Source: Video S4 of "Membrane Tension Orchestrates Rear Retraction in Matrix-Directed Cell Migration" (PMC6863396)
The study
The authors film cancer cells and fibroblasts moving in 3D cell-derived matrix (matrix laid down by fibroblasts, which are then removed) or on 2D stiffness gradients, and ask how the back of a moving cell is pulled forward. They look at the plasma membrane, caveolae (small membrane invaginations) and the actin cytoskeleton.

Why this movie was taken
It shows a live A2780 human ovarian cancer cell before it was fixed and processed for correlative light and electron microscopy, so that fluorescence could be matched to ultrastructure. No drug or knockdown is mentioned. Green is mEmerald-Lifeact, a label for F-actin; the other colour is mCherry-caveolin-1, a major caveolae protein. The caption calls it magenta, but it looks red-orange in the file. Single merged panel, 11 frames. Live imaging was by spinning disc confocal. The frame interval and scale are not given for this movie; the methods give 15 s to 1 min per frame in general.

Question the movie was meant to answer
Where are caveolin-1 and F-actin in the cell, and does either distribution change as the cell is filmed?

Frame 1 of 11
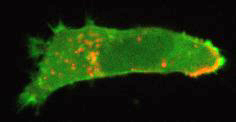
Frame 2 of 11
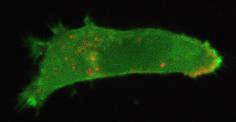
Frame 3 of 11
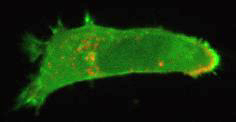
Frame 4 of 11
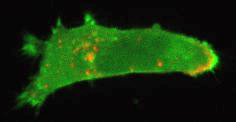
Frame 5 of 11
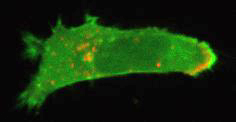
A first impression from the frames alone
The caveolin-1 domain is gathered between a retracting end face and an almost fixed corner, and its peak shifts from flank to end face. The frames show a long caveolin-1 band, heaviest on one flank in frame 1, become a compact patch brightest across the end face by frames 10-11. The actin-rich corner at the end of that flank barely moves, while the tip covers about a tenth of the cell length. By eye, the edge between corner and tip shortens by about half or more. So the domain does not simply translate with the rear. Inference: rear membrane loses area faster than it loses caveolin-1, or caveolin-1 is recruited to the edge lying across the direction of pull. Caveolae are known to accommodate slack membrane when tension falls, so gathering would suit a low-tension rear. Rotation of the cap in the focal plane is an alternative.

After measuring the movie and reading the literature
Caveolin patch compacts as one rear shortens
In one crawling cancer cell, the caveolin-rich strip at the back gets a fifth to a third shorter and brighter as the rear pulls in, but the actin there brightens even more and three of four other caveolin movies do not show it cleanly or at all, so it looks like ordinary gathering at a retracting edge.

First, what counts against it. Shortening with signal kept appears in this one cell and in 0 of 4 other caveolin segments; one other cell shortens but loses signal, and one does the opposite. In this cell it is not specific to caveolin: along the same contour F-actin label per unit length rises 61%, caveolin-1 29%. In Fig. 3B, mean rear caveolin in 12 unperturbed cells stays roughly flat. There is no z-stack, membrane marker, photoconversion or tension measurement for this cell.

The movie shows an A2780 ovarian cancer cell with a caveolin-1 band round its rear. The first reader saw the band gathered between a retracting tip and a nearly fixed corner, its peak moving to the end face. I measured frames 3-11; frames 1-2 differ in brightness.

Gathering is seen. The contour from tip to corner shortens from 34 to 20 pixels and the band's half-maximum length from 45 to 30.5. Caveolin is not lost: the total changes little in 8-pixel contour bands and rises with deeper bands or higher baselines.

Two parts of the description fail. The corner moves 5.6 pixels in x, like a vesicle in the cell body (6.0), while the tip moves 16.3. So the rear shortens relative to a translating body. With 5- or 8-pixel bands the caveolin peak keeps its distance from the corner while the tip closes on it; a 12-pixel band gives an unstable peak. Density rises about equally on end face and flank, and the flank stays brighter per unit length, so selective recruitment to the edge across the pull is not supported.

Inference: visible rear contour shortens faster than cortical material leaves it. Electron microscopy of this cell shows a folded rear with caveolae, which fits but does not test this. The main rival is a cap tilting into the single optical plane: its axis turns 30 degrees, the band thickens inward and both labels brighten. I put gathering at about 50% and tilt at about 30%. In the one membrane-marker cell, the rear domain advances 17 pixels with no clear shortening.

The paper states that membrane and caveolae accumulate at retracting rears and suggests a reservoir. Later RPE1 work reports that rear retraction concentrates caveolae, and mitotic HeLa work ties caveolin accumulation to edge retraction. What remains new is one cell's contour measurement of a known behaviour.

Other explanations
(a) Tilt or roll of the cap through one optical plane. SEEN: axis turns 30 deg in plane; band thickens inward 7 to 9 px; both labels brighten together. AGAINST: cell area changes 3% and cytosolic, nuclear and vesicle red are flat, which does not test local tilt. No z-stack. About 30%.
(b) Net recruitment of Cav1 (with or without F-actin) to the rear. FOR: some totals rise 28-67% by baseline; the paper's model is recruitment by positive feedback. AGAINST: +2 to +6% in 8 px bands; flank and end face rise alike; perinuclear pool unchanged. About 15% as main cause; preferential recruitment to the edge across the pull about 5%.
(c) Display scaling, bleaching, drift: real for frames 1-2, excluded; frames 3-11 have flat references. Under 5%.
(d) Corner as an anchored adhesion: it moves with the cell-body vesicle, and adhesions are fewer behind the nucleus (Fig. S1G). Under 5%.

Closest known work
Nearest: PMC11509677 (opened in passages; eLife 2024, RPE1). Sudden rear retractions cause "an apparent accumulation of caveolae at the rear"; retraction is said to promote accumulation. Same: retraction concentrates caveolar proteins. What is left as new: only a length-and-content measurement along the contour, in one cell.
PMC4910015 (opened in passages; Nat Commun 2016, HeLa mitotic rounding). Cortical RFP-caveolin-1 correlates with local retraction velocity, myristoylated GFP poorly; "gathering the membrane components". Same: caveolin enrichment at a retracting edge, with a membrane control. Differs: not migration.
PMC6863396 (source, opened): accumulation and reservoir idea.
PMC7984637 (opened in passages): non-spatial models; no spatial caveolin measurement in passages read.
PMC5552771 (abstract only): caveolin-1 density under tension, no migration.

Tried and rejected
Frames 1-2 excluded from intensity trends. First contour profile noisy; replaced in checks. A check cap integral (+36%) used a drifting box-median background and the script then crashed on mmc6; replaced by fixed baselines. First mmc3 trace unusable because the rearmost point jumped; replaced by gyration, where threshold 70 gives a weak decline (rho -0.51) and threshold 100 none (rho 0.11, with fragmentation in some frames). Cell length in a check unreliable. "Fixed corner" rejected. "Peak migrates to the end face" not supported with 5 and 8 px bands; unstable with 12 px. "Cav1-specific gathering" not supported (Lifeact).

